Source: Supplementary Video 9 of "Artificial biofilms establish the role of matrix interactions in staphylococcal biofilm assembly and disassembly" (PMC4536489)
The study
The authors ask how physical interactions between staphylococcal cells and the polymers of the extracellular matrix contribute to the structure and mechanics of biofilms. They vary pH in natural biofilms and in artificial mixtures of cells and polymer, and track individual cells by confocal microscopy.

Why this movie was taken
It is the pH-treated sample of a pair; the untreated control biofilm (pH 4.6) is in a separate movie. A Staphylococcus aureus SH1000 biofilm was grown for 18 hours at 37 °C, 60 RPM, in a chambered coverglass. The medium was then replaced with pH-adjusted medium, bringing the pH to 6.9, and the biofilm was imaged about 3 to 4 hours later (methods and legend differ). Green is Syto9, a nucleic acid stain marking the bacterial cells; the matrix is not labelled. Single panel, one confocal plane, 100x oil objective, field about 31 × 31 µm. The methods give series of 150 images at 15 frames per second (about 10 s); no clock is printed, and playback may repeat frames. Scale bar 5 µm.

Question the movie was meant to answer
How much, and in what way, do individual cells in the biofilm move at this pH?

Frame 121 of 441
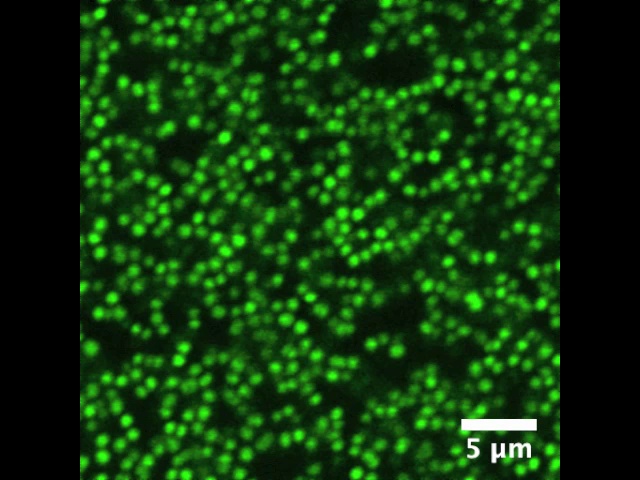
This is a community of Staphylococcus aureus, round cells that lack flagella and are held together by a matrix they make themselves. In other work, that matrix includes the polysaccharide PNAG, proteins and extracellular DNA, in proportions that vary by strain. Fermentation acidifies a growing biofilm, as in the pH 4.6 control, and acid keeps amines on PNAG and many proteins positively charged, so they can bridge negatively charged DNA and cell walls. Raising the pH to 6.9 should remove part of that charge. This could loosen the bridges, although less-charged PNAG might instead stick to itself more. Cell motion tests which wins: bound cells should barely quiver, while freed cells, under 1 µm across, should wander by Brownian motion within seconds.

Hours after the pH change, the community is still crowded. Syto9 marks hundreds of cocci, some in pairs, short rows and small clusters that probably reflect division or adhesion, with dimmer cells lying partly out of the plane. Yet many neighbours stand apart, and cell-free pockets several micrometres wide separate the groups. These spaces could hold unlabelled matrix or just fluid. The population has not dispersed wholesale, but a single frame cannot show whether its cells are bound or merely crowded.

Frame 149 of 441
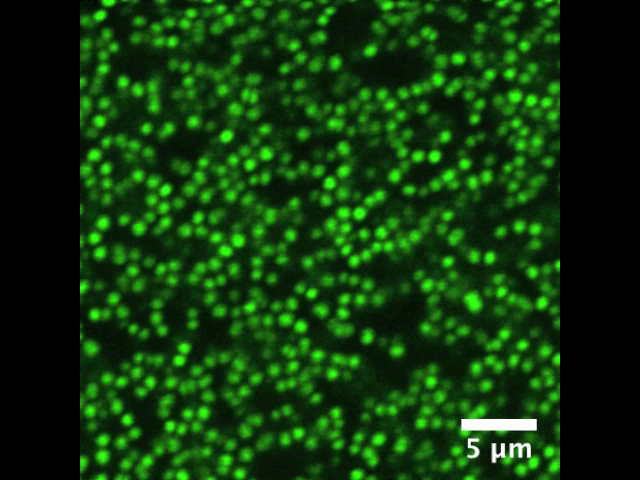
Cells in this biofilm are not equally free: most stay held in place while a minority shift by a good part of their own diameter. Rows and clusters keep their arrangement, typically moving less than 0.1 µm. Next to the cell-free pocket below the centre, however, a bright coccus moves about 0.5 µm and opens into an upright two-part body, its lobes about 0.5 µm apart, probably sisters seen side-on after turning. A dimmer coccus beside its bright neighbour stays within about 0.3 µm and fades, and that neighbour barely moves. Small patches left of centre, and up and left of the central cluster, rearrange just as much.

Neighbours move different amounts in different directions and the field as a whole does not drift, which fits Brownian motion. Each image is shown about twice, so this interval is about 0.9 s, when a coccus in water should wander more than 1 µm. Most cells are therefore restrained, probably by matrix links, adhesion to sister cells or crowding. The mobile few may have lost such links at pH 6.9; in the study's pH 4.6 control biofilm almost nothing moves, which supports this, though it is a different field.

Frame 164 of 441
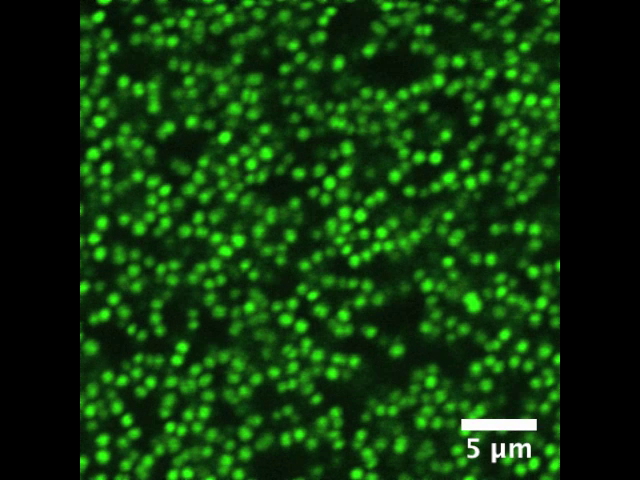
The mobile cells stay local, so they look loosened rather than released. The two-part body beside the pocket below the centre keeps tumbling: its outline turns from upright to broad while it brightens and dims, as if one lobe tips out of the focal plane. Yet it ends only about 0.5 µm from where it started. To its right, the dim coccus and the bright neighbour hardly move, and the diagonal rows near the centre keep their order and spacing. Farther up and left, a loose row changes as one coccus comes sharply into focus, so motion also occurs in depth.

Only about 0.5 s passes, as each image is shown about twice, when a free coccus in water would typically wander about 1 µm. Turning more than travelling suggests caging by neighbours or a flexible tether, perhaps a remaining polymer strand; with the matrix unlabelled, these cannot be told apart. The pockets keep their outlines and no cluster visibly breaks up, so the network still bears structure at pH 6.9.

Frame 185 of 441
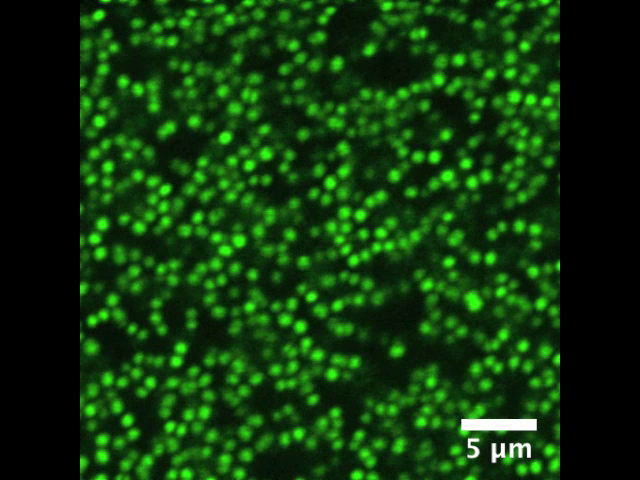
Loosened cells now move in depth as well as sideways while the scaffold around them holds. The tumbling two-part body beside the pocket below the centre sinks largely out of focus early in the interval, flashes back briefly, and ends as a faint spot about 0.6 µm nearer the dim cells at the pocket's left edge. This weakens my earlier reading that it mainly turned in place, but it has not clearly escaped, and one plane cannot show how deep it went. Just up and left of it, a coccus moves about 0.7 µm, nearly its own diameter, in small steps toward a short row and ends beside it.

The long diagonal row near the centre and the bright doublet to its lower right keep their arrangement, so sample drift or refocusing is unlikely. About 0.7 s passed, with each image shown about twice, when a free coccus in water could wander about 1.1 µm. The shifting coccus is therefore probably only weakly restrained, while rows stay coupled by matrix or cell-cell adhesion, which the unlabelled matrix cannot distinguish.

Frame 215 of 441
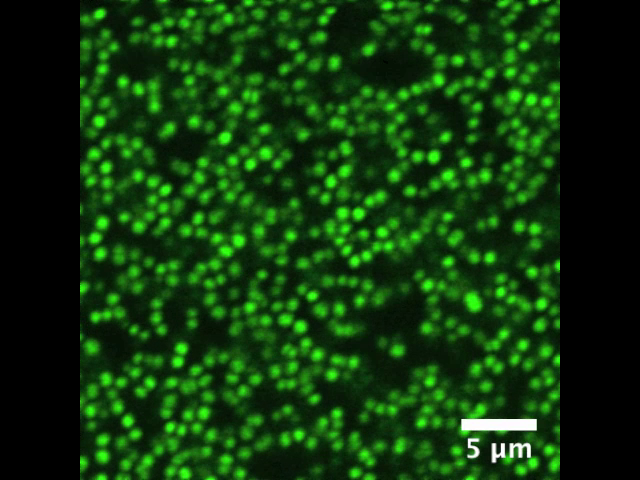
The local restraints now look like elastic or crowded cages: some cells make excursions and partly return, while their surroundings keep their order. In the short row above the pocket below the centre, one coccus moves about 0.7 µm toward its neighbours below, then comes roughly two-thirds of the way back. That suits a cell held by a flexible tether or rebounding off neighbours, though a random walk could do the same once. Right of centre, what are probably two linked cocci shift about 0.7–1 µm, away from two brighter cells that stay put, opening a gap in their row. The two keep a spacing of about 0.75–0.9 µm as they go, as joined cells would.

The diagonal row and the bright doublet hold throughout. About 0.9 s passed, enough for a free coccus in water to wander over 1 µm, so only a few cells approach free motion. The out-of-focus two-part body drifts farther toward the dim cells at the pocket's edge and merges with their haze, while the dim coccus beside the bright neighbour stays at its place.

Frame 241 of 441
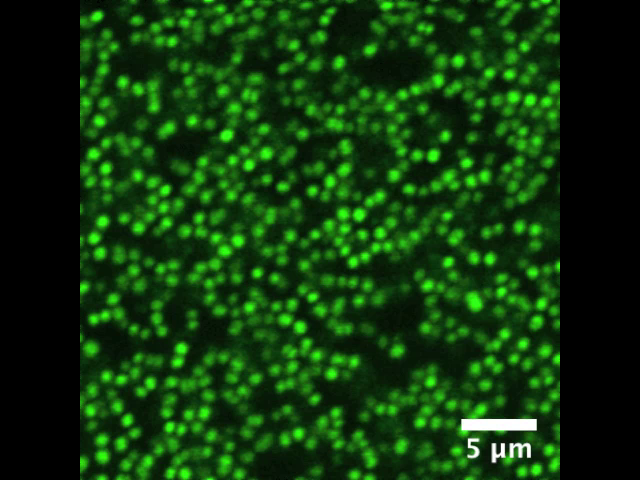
Some mobile cells return, which strengthens the idea that they are restrained rather than free. Right of centre, the linked pair that had opened a gap moves back about 0.5 µm, narrowing the gap to its two brighter neighbours by about 0.4 µm. A weak tether, a recoiling matrix strand or rebound from unseen cells could do this, and chance alone could too, though this is now the second partial return.

Motion in depth accompanies the sideways motion. Up and left of the central cluster, a dim coccus sharpens and shifts, and faint cells just left of the cluster become clear. Above the pocket, one spot in the short row resolves into two and then closes into an elongated one, probably a doublet turning. At the end a faint spot also reappears near the tumbling body's old site, so that body has probably begun to rise again from just out of focus.

Meanwhile the diagonal row and the bright doublet stay put, so refocusing is not the cause. Over roughly 0.8 s, with each image shown about twice, the scaffold persists and cells rattle within it.

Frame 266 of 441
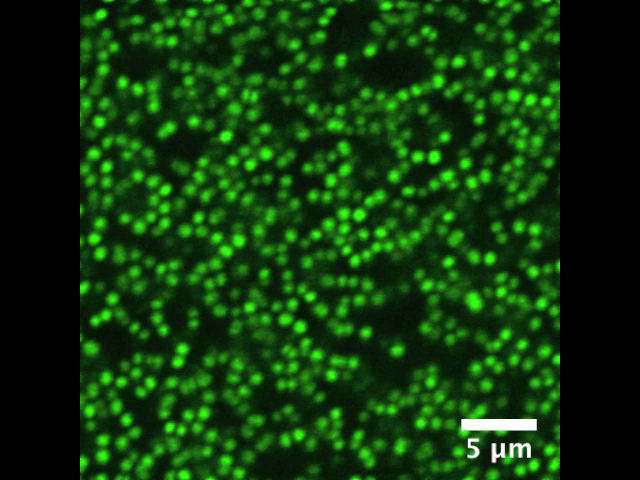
Restraint in this biofilm now looks partly like hinging: a cell can turn about a neighbour while its connection to the scaffold holds. Right of centre, the linked pair swings from nearly level to steep early in the interval, within about 0.2 s, then stays steep and keeps rotating slowly. The cell nearer the two bright neighbours wavers by up to about 0.5 µm but ends almost where it began, while its partner sweeps about 1 µm around beneath it, at a nearly constant spacing. An incompletely separated sister wall or flexible polymer link could act as the pivot. This is not a simple return toward the neighbours, as the previous partial recoil might have suggested.

At the edge of the pocket below the centre, a spot close to the tumbling body's old site brightens in the second half and is sharp by the end. It is probably that body rising back into the plane, although a different cell fits as well.

The diagonal row and bright doublet again hold, so over roughly 0.8 s (each image shown about twice) mobility remains local and uneven, with no sign of progressive breakup.

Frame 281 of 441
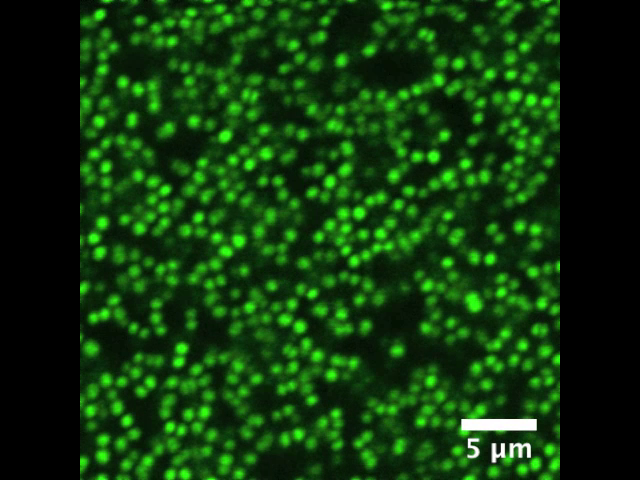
The tumbling two-part body is back in the plane, still turning, so it seems caged in position rather than lost. The bright spot at the edge of the pocket below the centre opens midway into two stacked lobes, dims, and brightens again about 0.5 µm from where it started. This two-lobed form settles the earlier doubt: the spot is a pair seen partly end-on. Between the diagonal rows near the centre, a coccus brightens while neighbouring cells stay sharp, so it probably rose from just above or below.

Some links flex without breaking. The linked pair right of centre stays steep and shifts only about 0.2–0.3 µm. Above the pocket, one cell of a row of dim cocci moves about 0.3 µm sideways at the end, kinking the row as it has done briefly before; this fits a flexible chain or loosely packed neighbours. The diagonal row and bright doublet still hold over roughly 0.5 s, with each image shown about twice.

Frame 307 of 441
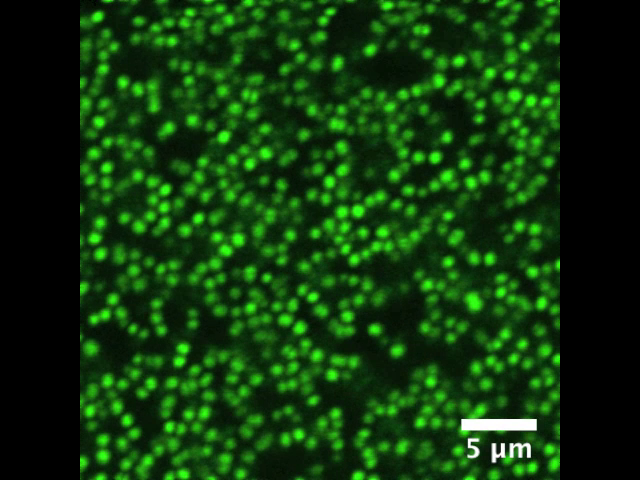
Loose cells here can move to a new position and then linger, so their confinement has soft edges rather than fixed walls. The two-part body at the edge of the pocket below the centre shifts about 0.5 µm into the open space early on, brightening, then wavers by no more than about 0.4 µm. This suggests a tether reaching its limit or contact with matrix or an unseen cell, and the pocket is therefore not necessarily just fluid.

The linked pair right of centre first moves together, about 0.7 µm toward its two bright neighbours, and then its upper cell fades, leaving one coccus beneath them. The pair has probably rolled in depth, and since both cells had travelled, my reading of a fixed hinge weakens. Up and left of the central cluster, a steep pair rotates to the opposite tilt while the coccus beside it sinks from focus and partly returns.

The diagonal row and bright doublet still hold over roughly 0.8 s (each image shown about twice), so local rearrangement has not spread into breakup.

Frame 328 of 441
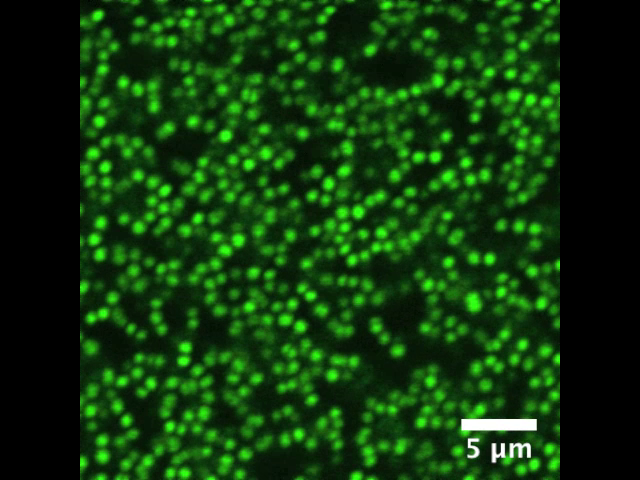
The tumbling pair beside the pocket below the centre turns almost freely while staying at its place. Its bright spot first elongates, then by the end shows two stacked lobes about 0.5 µm apart, compact enough to be sisters still joined. Just below it, the dim coccus beside the bright neighbour brightens, so three cells are now visible rather than two. A free doublet in water would turn tens of degrees in roughly 0.7 s (each image shown about twice), so little seems to hinder this pair's rotation.

Right of centre, the coccus that had been left beneath the two bright neighbours moves about 1 µm in small, continuous steps until it lines up with them, restoring a row. Because it can be followed throughout, it is the same cell circling its neighbours rather than a new one rising into view, which favours a loose attachment over detachment.

The diagonal row and bright doublet hold again, so the scaffold still bears structure.

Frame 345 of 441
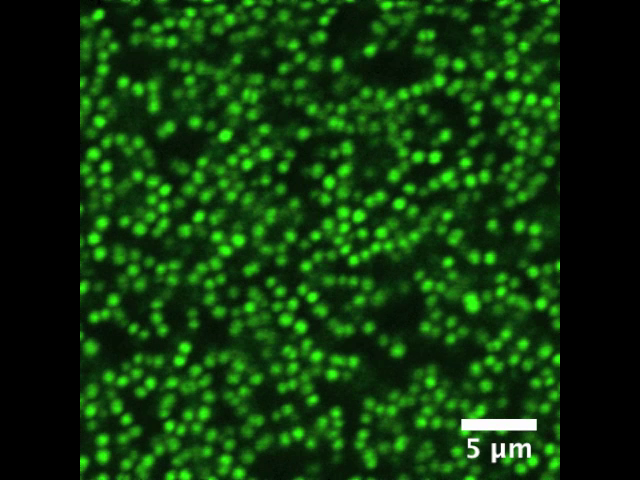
The looser cells keep exploring their cages, and the row right of centre again behaves like a weak, reversible contact. The coccus that had lined up with the two bright neighbours sits about 0.6 µm farther away by the end, reopening a gap, while those two stay put. Such repeated opening and closing fits a slack tether or confinement by unseen neighbours better than firm adhesion.

At the edge of the pocket below the centre, the two-part body closes to one spot, as if turning end-on, dims briefly and moves about 0.5 µm away, while the coccus beside the bright neighbour dims. These two now lie about 1.3 µm apart in the plane, which fits separate cells rather than halves of one doublet.

Between the diagonal rows near the centre, a coccus brightens again with little sideways movement, having been sharp and then dim before, so it probably bobs through depth. Sharp neighbours and the persisting row and bright doublet argue against refocusing. Over roughly 0.5 s (each image shown about twice), the scaffold holds.

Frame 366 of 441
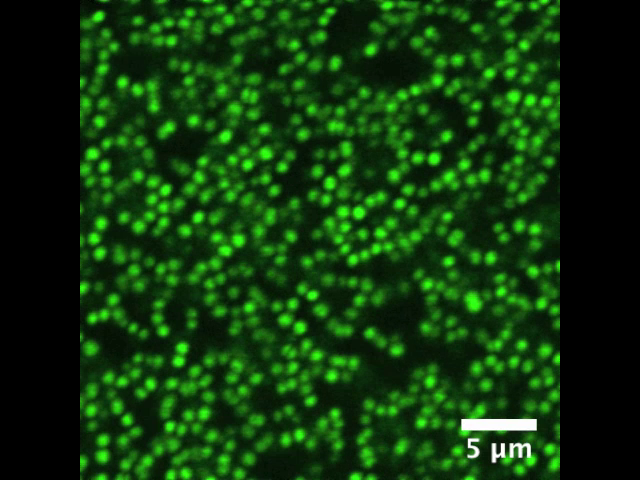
Separated neighbours come back together in this interval, which suggests loose coupling rather than escape. At the edge of the pocket below the centre, the tumbling body first lingers, then late on moves about 0.5 µm back toward the dimmer coccus beside the bright neighbour. They end about 1.1 µm apart, near contact, so cells here meet and part repeatedly. Right of centre, the single coccus resolves early into two stacked cells, which stay resolved while the gap to the two bright neighbours narrows by about 0.4 µm. The linked pair was probably partly out of plane rather than broken, although an unrelated cell rising beside it would look the same.

Depth motion continues: one coccus just left of the central cluster loses about half its brightness midway and stays dim, and another beyond the lower end of the diagonal row also dims. That row and the bright doublet hold over roughly 0.7 s, with each image shown about twice. The persistent scaffold with reversible local excursions still fits soft caging, whether by matrix tethers or crowding.

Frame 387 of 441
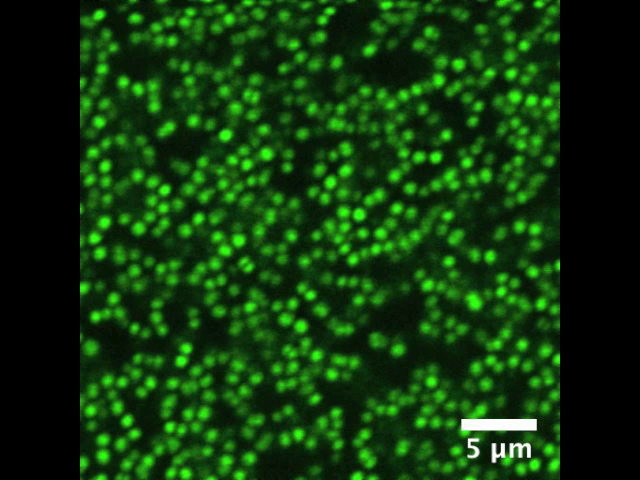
Some cells in this biofilm remain coupled as sisters while they move. Left of the diagonal row near the centre, a compact two-part body, resolved before it dimmed, sharpens again early in the interval and shifts about 0.8 µm. Its halves stay only about 0.5 µm apart across a thin dim line. This is probably a late-dividing coccus, with the unstained septum separating its nucleic acid. Septation takes minutes, so the cell must have turned or risen into view already divided.

At the edge of the pocket below the centre, the tumbling two-part body sinks briefly, returns, and presses against the dimmer coccus until they form one broad spot. Right of centre, the steep pair also blurs into one elongated spot. Both fit pairs tipping in depth, or one cell slipping over another. The dim row above the pocket, kinked earlier, now resolves as nearly straight, so any distortion was local and reversible.

The diagonal row and bright doublet hold over roughly 0.7 s (each image shown about twice), again favouring soft confinement over dispersal.

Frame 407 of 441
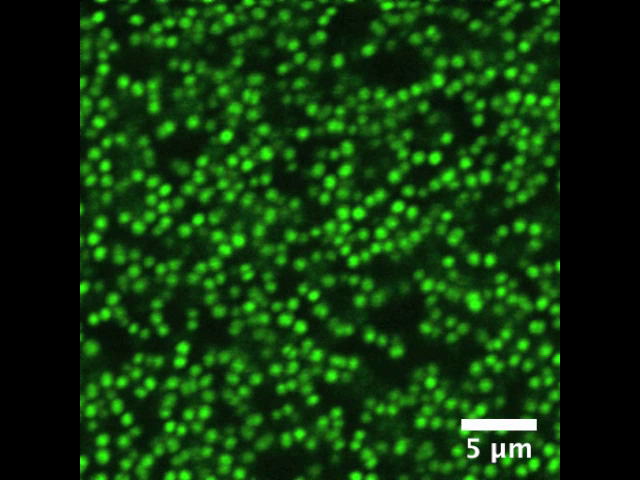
The tumbling pair at the edge of the pocket below the centre behaves as linked cells turning within a cage. The broad spot separates into its two-part body, steep and with lobes about 0.5 µm apart, and the dimmer coccus lying against it. The body then tips end-on into one round spot, so that at the close two spots lie about 0.9 µm apart, pointing toward the bright neighbour. Three cells are involved, and the dimmer one stays near the bright neighbour while the body moves only about half a micrometre.

The two-part body left of the diagonal row wobbles and shifts by about 0.5 µm but keeps its halves together, as expected if unseparated sister walls join them. Right of centre, the elongated spot shortens to one round coccus nearly in line with its two bright neighbours, so its partner probably tipped out of plane.

Over roughly 0.6 s (each image shown about twice), the diagonal row and bright doublet hold. Turning is more conspicuous than travel, favouring local confinement over release, but neither tethers nor crowding can be singled out.

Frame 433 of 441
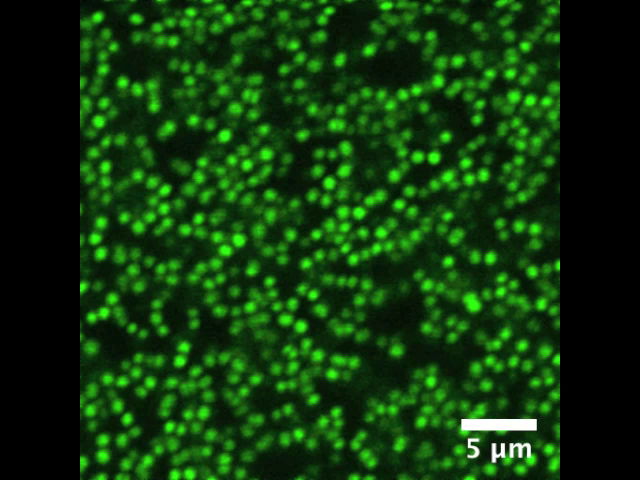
The two-part body at the edge of the pocket below the centre now travels as well as turns, so its cage is wider or softer than its tumbling alone suggested. Its two lobes reappear, rotate from steep through tilted to level, and end dimmer beside the cluster to their left, about 0.7 µm from the start and away from the bright neighbour. Its compact outline can be followed almost throughout, so this is probably one body moving. The dimmer coccus beside the bright neighbour stays behind at its old position, so the two are not firmly joined.

Right of centre, the single coccus resolves into two stacked cells partway through, briefly loses the lower one, and ends stacked again, as expected if a linked partner tips in and out of plane. The two-part body left of the diagonal row turns without separating, consistent with joined sisters. The dim row above the pocket resolves into a straighter, evenly spaced chain.

The diagonal row and bright doublet hold over roughly 0.8 s (each image shown about twice). Mobility is still mostly local, with no breakup.

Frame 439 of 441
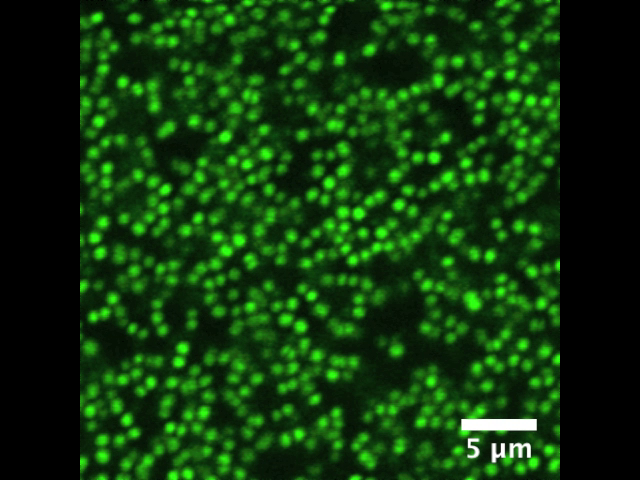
Cells cross the focal plane within a fraction of a second in the loosest part of the biofilm, while its scaffold holds. Beside the pocket below the centre, the two-part body that had been travelling fades from the plane early. Just above it, a coccus that was already faintly visible sharpens in place, then edges about 0.3 µm toward its upper neighbour. Only about 0.2 s passed, so one cell sinks as another, separate one rises; the body has not jumped. The dim coccus beside the bright neighbour stays throughout.

The two-part body left of the diagonal row swings through upright to the opposite tilt and moves about 0.5 µm without separating, as joined sisters would. Right of centre, the stacked pair stays resolved and shifts by only about 0.2 µm.

The diagonal row and bright doublet hold to the end, never moving more than about 0.15 µm. At pH 6.9 the biofilm behaves as a persistent network with locally mobile cells. The pH 4.6 control biofilm shows no comparable rattling, which fits loosening by the pH change, although the fields are different.

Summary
This S. aureus biofilm, 3–4 hours after its pH was raised to 6.9, behaves as a persistent network with a minority of loose cells rattling inside it. Frames 121 to 439 span about 10 s, since each image is shown about twice. Most cells barely move: typical displacements are under 0.1 µm, and the diagonal row near the centre and the bright doublet never shift by more than about 0.15 µm. The cell-free pockets also persist. The cells lack flagella, so thermal agitation probably drives the motion.

Beside the pocket below the centre, a compact two-part body tumbles, sinks out of focus by frame 185, is back and two-lobed by 273–281, and travels about 0.7 µm by 433 before fading. A separate dim coccus next to it stays put. Right of centre, two apparently linked cells open a gap by 215, partly close it by 241, swing steeply by 247, circle their neighbours by 328 and restack by 353. Matrix tethers, sister-wall links and crowding could each confine these cells. The unlabelled matrix hides which.

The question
At this pH about one cell position in eleven changes strongly over the 10 s, through moves of roughly 0.4–1 µm, rotation or crossing of the focal plane; most of the rest only quiver. The mean squared displacement of followed cells stops growing after about a second, neighbours move in different directions, and excursions partly reverse. This fits confined Brownian motion, not flow or drift. The mobile share does not grow during the movie.

In the pH 4.6 control, no cell position changes that strongly and positions stay fixed to within measurement noise. In the study's planktonic S. epidermidis, about four in five do. The treated biofilm therefore lies much nearer to arrest than to free suspension, but is clearly looser than the control. The study's S. epidermidis pair shows the same contrast. This supports loosening by higher pH, and fits the idea that positively charged proteins bridge DNA and cell surfaces in acid (PMC11188362). However, these are single, different fields, the fastest cells are lost as they leave the plane, and medium replacement alone was not shown.

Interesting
1. Large pockets stay nearly empty although mobile cells border them, and a bright coccus below the centre stays still beside open space, to within 0.1 µm. The pockets may hold cell-excluding matrix, and that coccus may be anchored out of plane. Moderate confidence. Label PNAG, protein and DNA, and follow tracer beads in the pockets.

2. The mobile cells are grouped: they neighbour one another about twice as often as chance would give, in patches left of centre, up and left of the central cluster, and beside the pocket. The diagonal rows, by contrast, are not more common or better aligned across the field than in a random packing. Loosening may begin where matrix links are sparse, or crowding may be lower just above or below. The grouping is clear in this one field; its cause is a guess. Take fast three-dimensional stacks with labelled matrix, and follow the same patches as pH rises.

3. Several pairs turn without separating: the two-part bodies beside the pocket and left of the diagonal row keep their lobes about 0.5 µm apart, and the linked cells right of centre stay about 0.6–0.9 µm apart whenever both are in focus. They are probably sisters joined by wall. In other work, S. aureus lacking the wall-cutting enzyme Atl forms larger clusters because daughters stay joined (PMC3409170). Unfinished separation may hold cells together independently of pH-sensitive matrix. Moderate confidence that they are sisters, low for the role. Stain walls, and compare mobility in mutants lacking Atl or Sle1, allowing for Atl's own part in building biofilm.

